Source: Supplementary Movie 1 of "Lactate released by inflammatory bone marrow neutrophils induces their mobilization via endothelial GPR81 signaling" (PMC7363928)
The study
The authors work with mice and ask how the metabolism of bone marrow neutrophils, and the metabolite lactate, relate to neutrophil behaviour in acute inflammation. One approach is two-photon imaging of the skull (calvarial) bone marrow in living, anaesthetised mice.

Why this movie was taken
It is the PBS-injected control for a companion movie of a lactate-injected mouse; imaging was about 3 h after injection. Sca-1-eGFP recipient mice were irradiated and given bone marrow from Ly6G-tdTomato donors. Red: tdTomato neutrophils. Green: Sca-1-eGFP, used to mark blood vessel endothelium (low in sinusoidal, higher in arterial cells); its bright signal can bleed into the red channel. Blue: second harmonic signal from bone. The authors analyse the superior sagittal sinus (central sinus of the calvaria), but it is not labelled in the frames. Single panel, maximum projection of a 70-100 µm stack. The printed clock runs from 0 to about 43 min (50 frames, so roughly 53 s apart; the methods state 30 s intervals). Scale bar 100 µm.

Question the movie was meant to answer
Where are neutrophils in the calvarial marrow and its vessels after a PBS injection, and do their number and position change over time?

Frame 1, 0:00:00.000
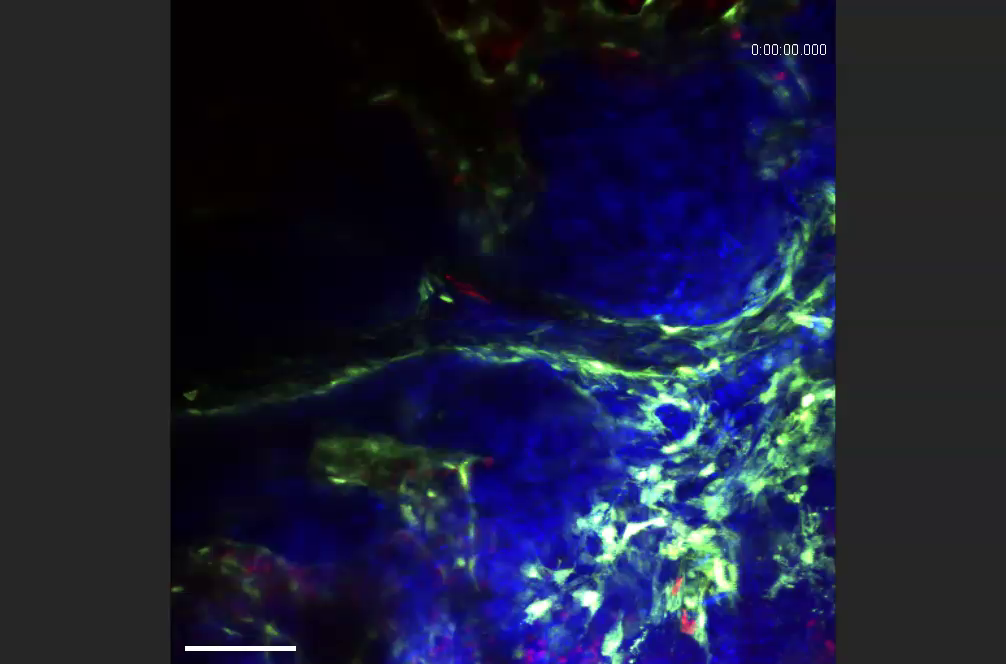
Calvarial marrow makes neutrophils in cavities within the skull bone and holds them there until they cross the thin sinusoidal endothelium into blood. In other work, CXCL12-CXCR4 signalling favours retention, while CXCR2 ligands and G-CSF promote release. This PBS mouse provides the baseline against which lactate's effect on that exit step can be judged.

At about 3 h after injection, the system looks quiet. Bone, seen by its second harmonic signal, surrounds marrow spaces and a long channel whose two Sca-1-eGFP-lined walls run roughly parallel and diverge toward a dense Sca-1-positive network. The channel is probably a large vessel, though without a blood tracer I cannot confirm its lumen or name it as the sagittal sinus. The brightest, branching cells in the network may include arterial endothelium, but also Sca-1-positive stromal cells.

Ly6G-tdTomato neutrophils, derived from the donor marrow, are sparse and lie mainly in marrow pockets at the edges of the field. One elongated signal lies along the channel's wall and a couple more sit within the bright network, where eGFP bleed-through calls for caution. The channel holds no obvious neutrophil crowd. The projection cannot separate cells inside a vessel from those above or below it, and one frame cannot show movement.

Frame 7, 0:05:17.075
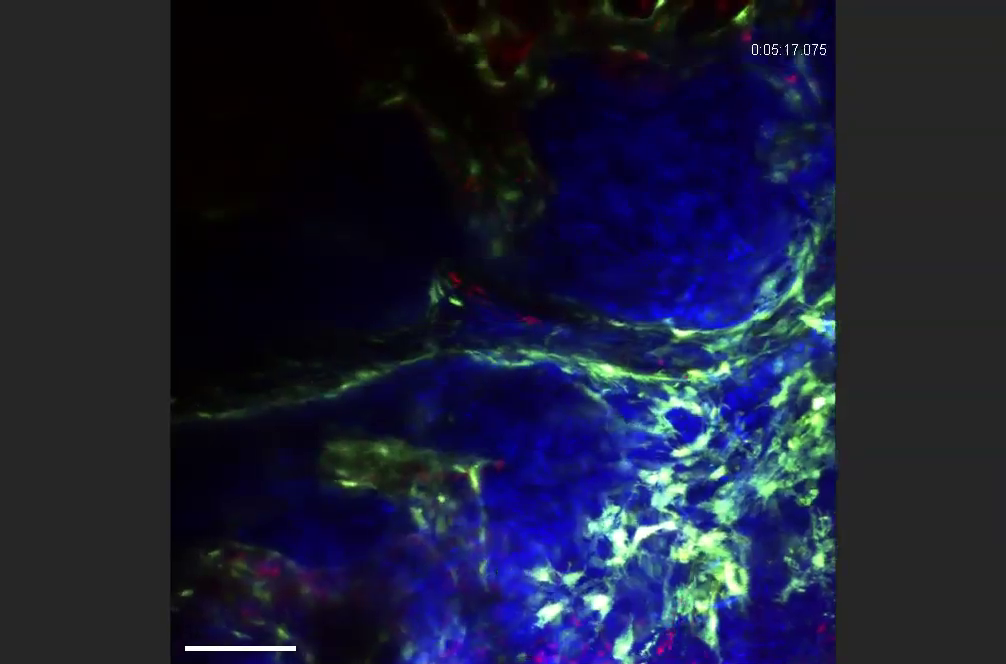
Neutrophils are moving even in this quiet baseline, although most stay in place. The long signal on the channel wall, which I treated as one elongated signal, now looks like at least two or three Ly6G-tdTomato cells in a file, because it separates into discrete bodies. The front of the leading cell advances along the wall toward the Sca-1-positive network, about 40 µm in five minutes after allowing for drift of the whole field, while the two behind it hardly progress. Free-flowing blood would carry a cell away between frames, so this pace suggests crawling, probably integrin-dependent, on the endothelium or just outside it; the projection cannot say which.

The two neutrophils in the bright network crawl away from the channel along separate paths, one of them at about 9 µm/min. The other reaches the edge of the field by about 4.5 min and is gone by 5.3 min, so it has migrated out of view rather than been lost in depth. A faint new spot by the channel's opposite wall may be another neutrophil. Marrow-pocket neutrophils stay broadly in place, so local motility is not accompanied by visible mass exit.

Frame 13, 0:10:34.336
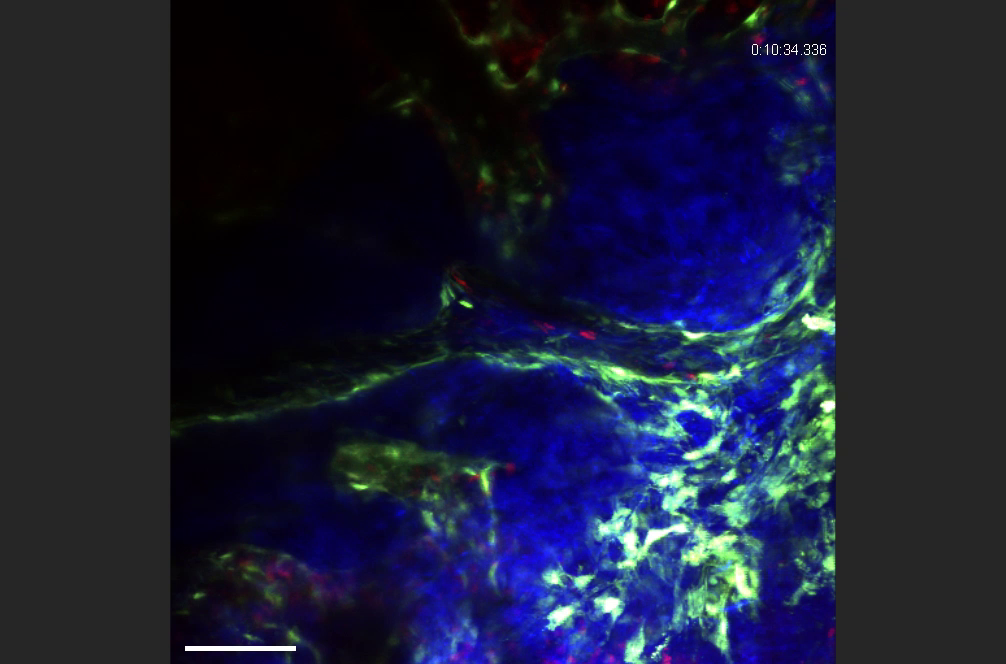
Individual neutrophils are patrolling or migrating along the channel while the marrow as a whole holds its cells. The lead Ly6G-tdTomato cell keeps heading toward the Sca-1-positive network, covering roughly 45 µm after allowing for tissue drift. It makes most of that distance by about 9 min, at around 10 µm/min, then slows. A second cell, probably the next in the file, sets off at about 7 min and takes the same route, keeping 25-30 µm behind without touching, while the third stays elongated at the channel's bend. Such different behaviour on the same route argues against passive transport. Neutrophils crawl inside inflamed muscle venules at about 10 µm/min, partly through the integrin Mac-1 [PMC4007766], though perivascular migration would look similar. The moving pair now projects between the two walls, so my earlier "along the wall" was too specific.

Between the walls near the bend, a bright Sca-1-eGFP-positive body swings toward the network and back between about 7 and 10 min while the wall beside it stays fixed. By the opposite wall, the faint cell persists and a second neutrophil becomes evident nearby; it may have migrated into the imaged volume or, less interestingly, drifted into focus. Neutrophils in the marrow pockets mostly move only with the tissue, consistent with basal retention.

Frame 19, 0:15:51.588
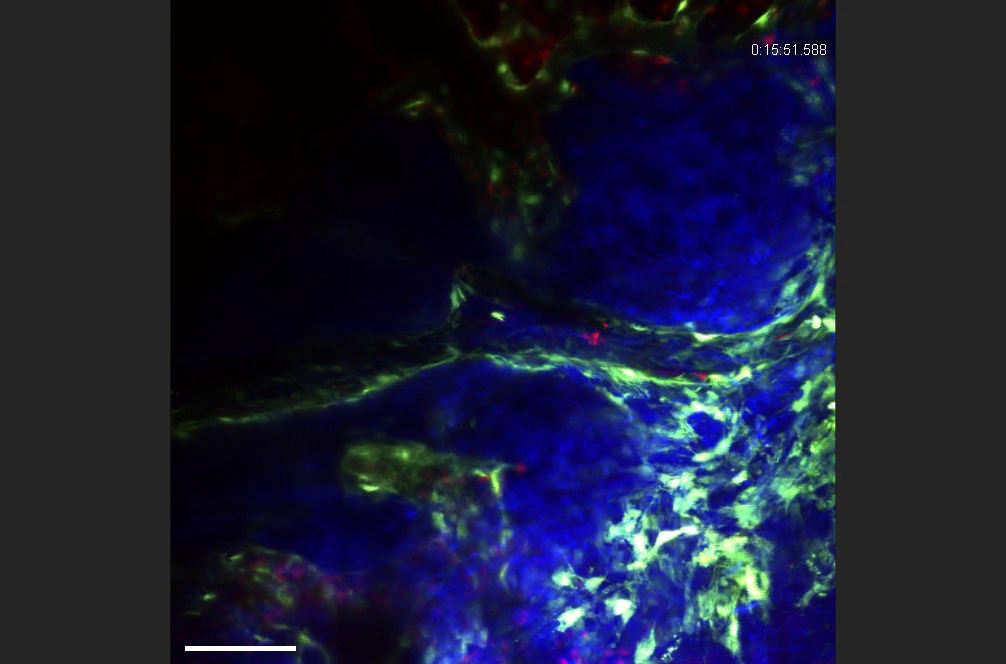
The lead Ly6G-tdTomato neutrophil has switched from travel to arrest: once drift is allowed for, it makes almost no headway. It changes shape, extending sideways toward one wall, while the follower keeps crawling roughly 30 µm and reaches it by about 14 min. The two now form a compact cluster, perhaps at a shared adhesive site or through a short-range attractant, though they could merely overlap in depth.

The bright Sca-1-eGFP-positive body between the walls again shifts about 20 µm toward the network, by about 13 min, and stays there. It made the same excursion and returned a few minutes earlier, and in some frames it shows at both ends of its path at once. It is therefore probably rocking about an attachment, such as a tethered cell or a flap of lining moved by flow, pulse or breathing, rather than migrating.

The elongated neutrophil at the bend fades from view, as does the fainter cell by the opposite wall; its brighter neighbour stays put. Toward the network end of the channel, another faint neutrophil has become visible and barely moves. Marrow-pocket neutrophils show no obvious exodus, so baseline traffic remains a matter of a few individually behaving cells.

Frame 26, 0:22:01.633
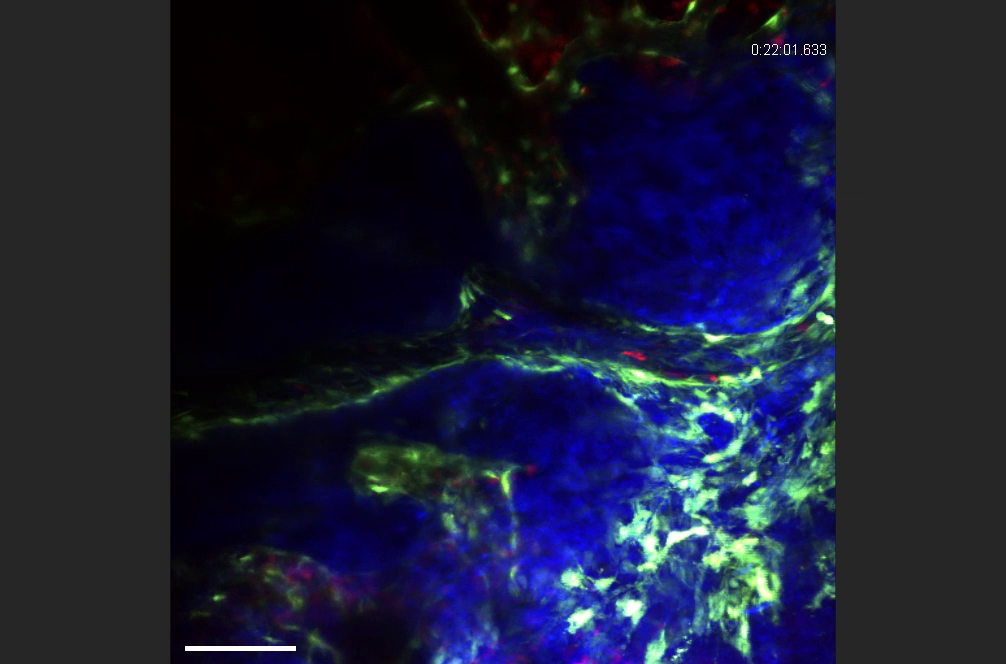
The clustered neutrophils end their arrest and resume migration. They hold position, changing shape, until about 17.5 min; by about 19.5 min the Ly6G-tdTomato signal has stretched along the channel and moves off toward the Sca-1-positive network. After drift correction it gains about 30 µm, mostly after 19 min, slanting toward the wall where the stationary neutrophil remains. Lengthening along the direction of travel suggests re-polarisation, with actin-driven protrusion in front and a contracting rear, so the pause was reversible. I can no longer resolve two cells: they may be aligned or overlapping, or one may have left the imaged depth.

The Sca-1-eGFP-positive body swings back to its starting place by about 18.5 min and out again by 22 min, which supports a tethered structure moved back and forth over a self-propelled cell. Frames about 53 s apart cannot give its true rhythm. Toward the network end of the channel, another neutrophil creeps along the wall at only about 2 µm/min, so cells here move at quite different paces. A faint neutrophil signal returns near the bend, so the earlier fading there may have reflected a change in depth rather than departure. The marrow pockets still show no obvious exodus, and the channel no accumulation.

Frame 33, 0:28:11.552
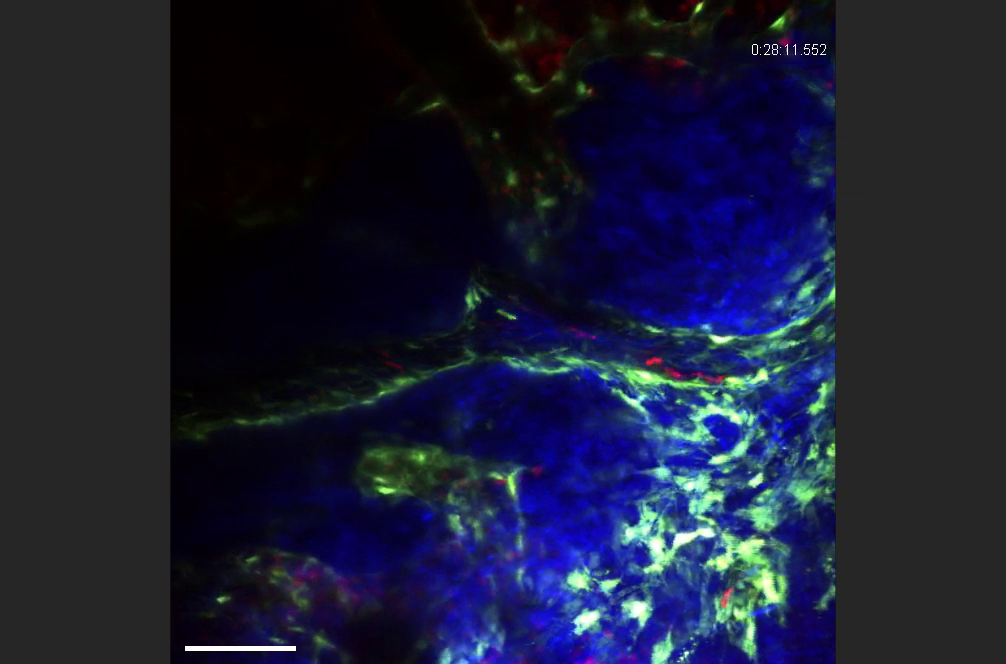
The baseline now shows a small, local gathering of neutrophils on one stretch of channel wall. The cell that had resumed migration slows again, gaining only about 13 µm after drift correction and becoming more compact. Between it and the stationary neutrophil, faint Ly6G-tdTomato signal brightens in place into a line about 50 µm long. This is probably several cells, or one very stretched cell, entering the imaged depth along the wall. A shared adhesive patch could explain the repeated arrests here, but a focus shift could contribute.

From the bend, a faint, thin neutrophil crawls up the middle of the channel at roughly 15 µm/min, while two others appear behind the bend and creep forward before one fades. Ahead, the slow neutrophil at the network end leaves the field by about 27 min. The neutrophils that travel all head toward the network. A bright Sca-1-eGFP-positive cell does the opposite: between about 25 and 28 min it moves some 45 µm from the network end back into the channel, at around 13 µm/min. This single one-way passage suggests a motile recipient cell, possibly a lymphocyte.

Within the network, a neutrophil appears by about 26 min and crawls away from the channel at around 9 µm/min. Marrow pockets still show no obvious mass exit.

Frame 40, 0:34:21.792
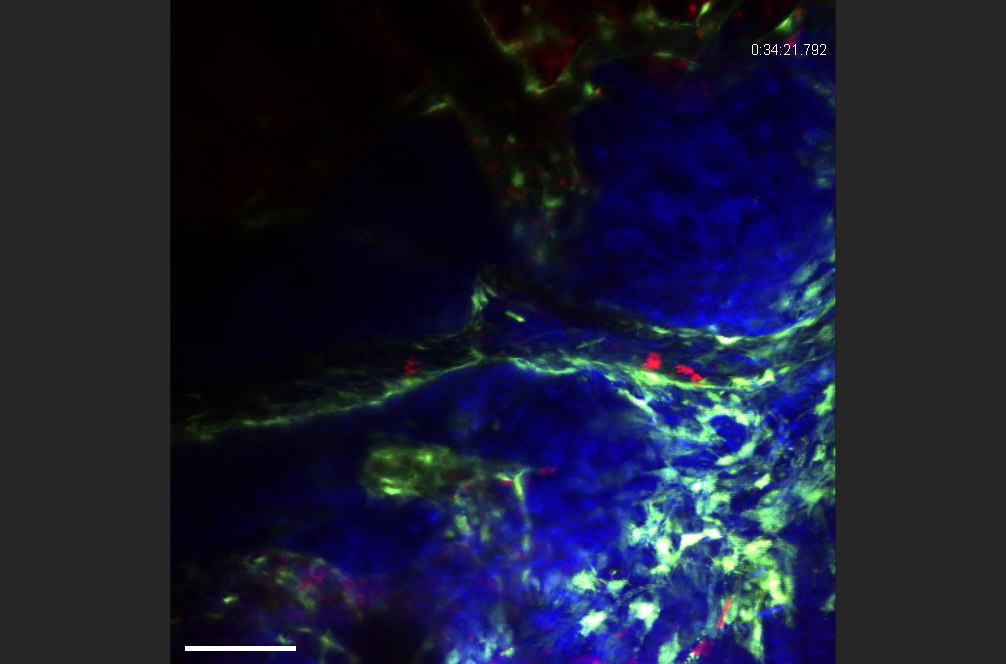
Neutrophils are now converging on one stretch of channel wall from both directions, so the local gathering is cell behaviour rather than only a focus change. A trailing Ly6G-tdTomato cell crawls up the channel at roughly 10-15 µm/min, stretches to touch the arrested cell by about 31.7 min, and rounds up with it into a lobed cluster. On the far side, the line along the wall reaches almost to the arrested cell at about 31 min, then draws in to two short bodies, probably two cells. These shift 15-20 µm toward the cluster after about 32 min, so my statement that travelling neutrophils all head toward the Sca-1-positive network no longer holds. Movement in opposite directions on the same stretch argues against carriage by flow and favours a shared adhesive site or short-range attractant. In tissue swarms, clustering neutrophils make the attractant LTB4 [PMC7372224], but a few cells are not a swarm.

Behind the bend, another neutrophil changes shape but advances only slowly. In the network, a second neutrophil follows the first along the same path, which one of the cells present at the start also took in the first minutes. Three users make a preferred track more likely. Marrow pockets still show no obvious mass exit.

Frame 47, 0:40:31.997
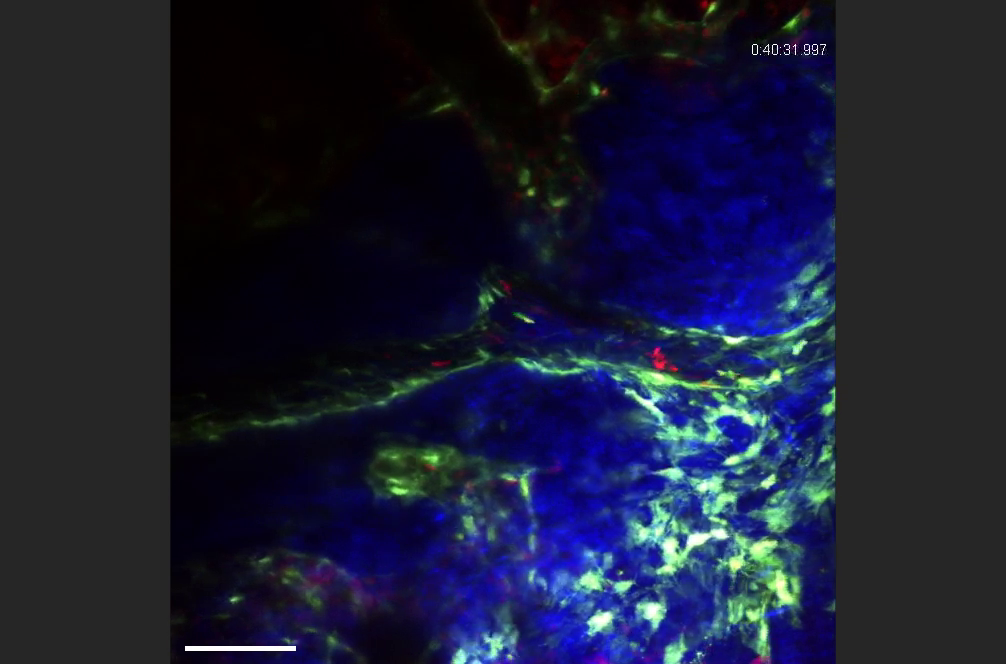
The neutrophil gathering consolidates rather than grows, as cells already close by draw together. The lobed Ly6G-tdTomato cluster holds its place against the tissue while changing shape, so its cells are arrested but not inert. The nearer of the two bodies on its far side crawls back roughly 15 µm and touches it by about 37-39 min, which strengthens the case for local attraction or shared adhesion. The farther body stays fixed to the Sca-1-positive wall and rounds up. After about 39 min it shrinks to a thin strip of tdTomato signal that still overlies the wall at 40.5 min. It may be flattening on the endothelium or starting to cross it, but sinking partly out of the imaged depth would look the same.

Behind the bend, the trailing neutrophil elongates and advances only about 3-4 µm/min, then stops by about 38 min, while another brightens in place at the opposite wall's corner. The network pair continues away from the channel and leaves the field, and a further neutrophil passes briefly through that edge of the field at about 36-40 min, so local traffic goes beyond what is imaged here. Marrow pockets still show no obvious mass exit, consistent with basal retention.

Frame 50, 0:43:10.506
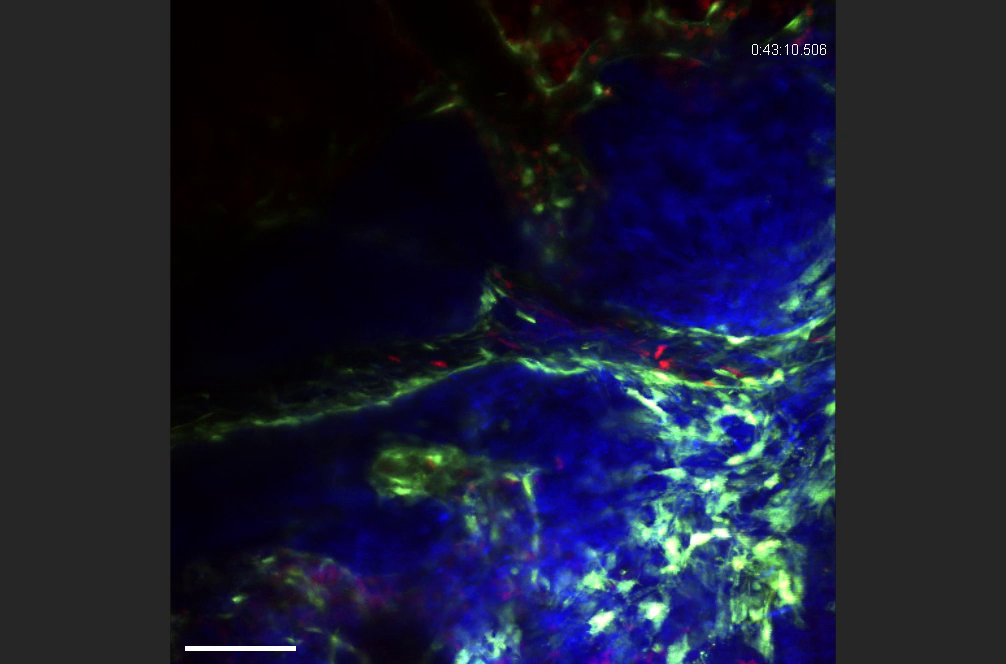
The baseline ends as it ran: a few neutrophils held at one site on the channel, and no visible mass release. The Ly6G-tdTomato cluster stays put but draws in its side lobe and resolves into two compact, touching bodies, so its cells are still reshaping while adherent. The thin strip left by the farther body remains on the Sca-1-positive wall. About 25 µm beyond it, another neutrophil signal brightens in place from about 42 min. Because the strip is still there, this is probably a different cell, and the strip's owner may still be flattened on the wall or part-way through it.

Behind the bend, the trailing neutrophil barely moves, and another becomes visible behind it. Faint tdTomato signals also emerge together along the channel and in a distant marrow pocket. Such simultaneous appearance fits a small focus shift, or a refresh of the compressed picture, better than influx. Over 43 minutes, then, PBS marrow shows slow, reversible crawling and local gathering against a mostly retained pool; whether the gathered cells sit inside the vessel remains unresolved.

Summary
Calvarial marrow makes neutrophils and, in other work, holds them through CXCL12-CXCR4 signalling until they cross sinusoidal endothelium into blood. In this PBS mouse, most Ly6G-tdTomato neutrophils stayed in marrow pockets for 43 min, moving mainly with the drifting tissue, while a few migrated along a Sca-1-lined channel, probably a large vessel. At 0 min they lay near its bend; by 10.5 min a lead cell, followed 25-30 µm behind by a second, had crawled toward the Sca-1-positive network at about 8 µm/min on average, too slow for free-flowing blood. The pair paused together around 14-17.5 min, then signal moved on again by 19.5 min. From about 28 min neutrophils gathered at one stretch of the channel: a trailing cell joined an arrested one by about 31.7 min, and cells on the far side moved back toward them. At 43 min two compact, touching bodies remained there, with a thin strip of neutrophil signal on the wall beyond. Arrest, shape change and movement in opposite directions point to active, probably adhesion-dependent motility rather than passive carriage.

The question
The movie answers this partly. Neutrophils are mostly in marrow pockets, with a few in or beside the channel and others in the Sca-1-positive network (0 and 34.4 min). Positions clearly change: channel cells advance between 0 and 22 min, then gather by 34.4 min, and network cells leave the field both in the first minutes and by about 39 min. Number along the channel rises modestly, from about three visible cells to at least five, and their signal area roughly triples by about 28 min and then levels off, without obvious mass release. Some of that rise may be cells coming into the imaged depth, and focus shifts, drift and overlap prevent a reliable count. Without a blood tracer, the projection cannot place cells inside the vessel. In the companion lactate movie, a similar Sca-1-lined channel is packed with neutrophils from its first frame, with around ten times more signal by area or above, and neutrophils also accumulate in the nearby Sca-1-rich region. Fields and display may differ, and this is one mouse each.

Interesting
Neutrophils repeatedly arrest in one part of the channel and then converge on one stretch of its wall (14-17.5 and 28-43 min). This could mark an adhesive endothelial patch or short-range attraction between cells. I am fairly confident of the gathering, but not of its cause. Imaging ICAM-1 and VCAM-1 with a plasma dye, then blocking integrins or LTB4 receptors, would help separate these.

Three neutrophils leave the network along nearly the same path, one at 0-7 min and two in succession at about 26-39 min, which could indicate a shared stromal or perivascular track. Confidence is low to moderate with three cells. Tracking many cells in 3D with vessel and matrix labels would test whether paths recur more than chance predicts.

A Sca-1-eGFP-positive body near the bend swings about 20 µm to and fro between the same two positions throughout the movie, while the wall beside it stays fixed. It is probably a tethered cell or flap moved by flow, pulse or breathing, which would be indirect evidence of a lumen; confidence is moderate for the rocking and low for the cause. Fast single-plane imaging with a plasma dye and heartbeat recording would test this. By contrast, another Sca-1-bright cell moves one way, about 45 µm against the main neutrophil direction (25-28 min), and may be a motile recipient lymphocyte; CD3 or CD45 labelling would identify it.

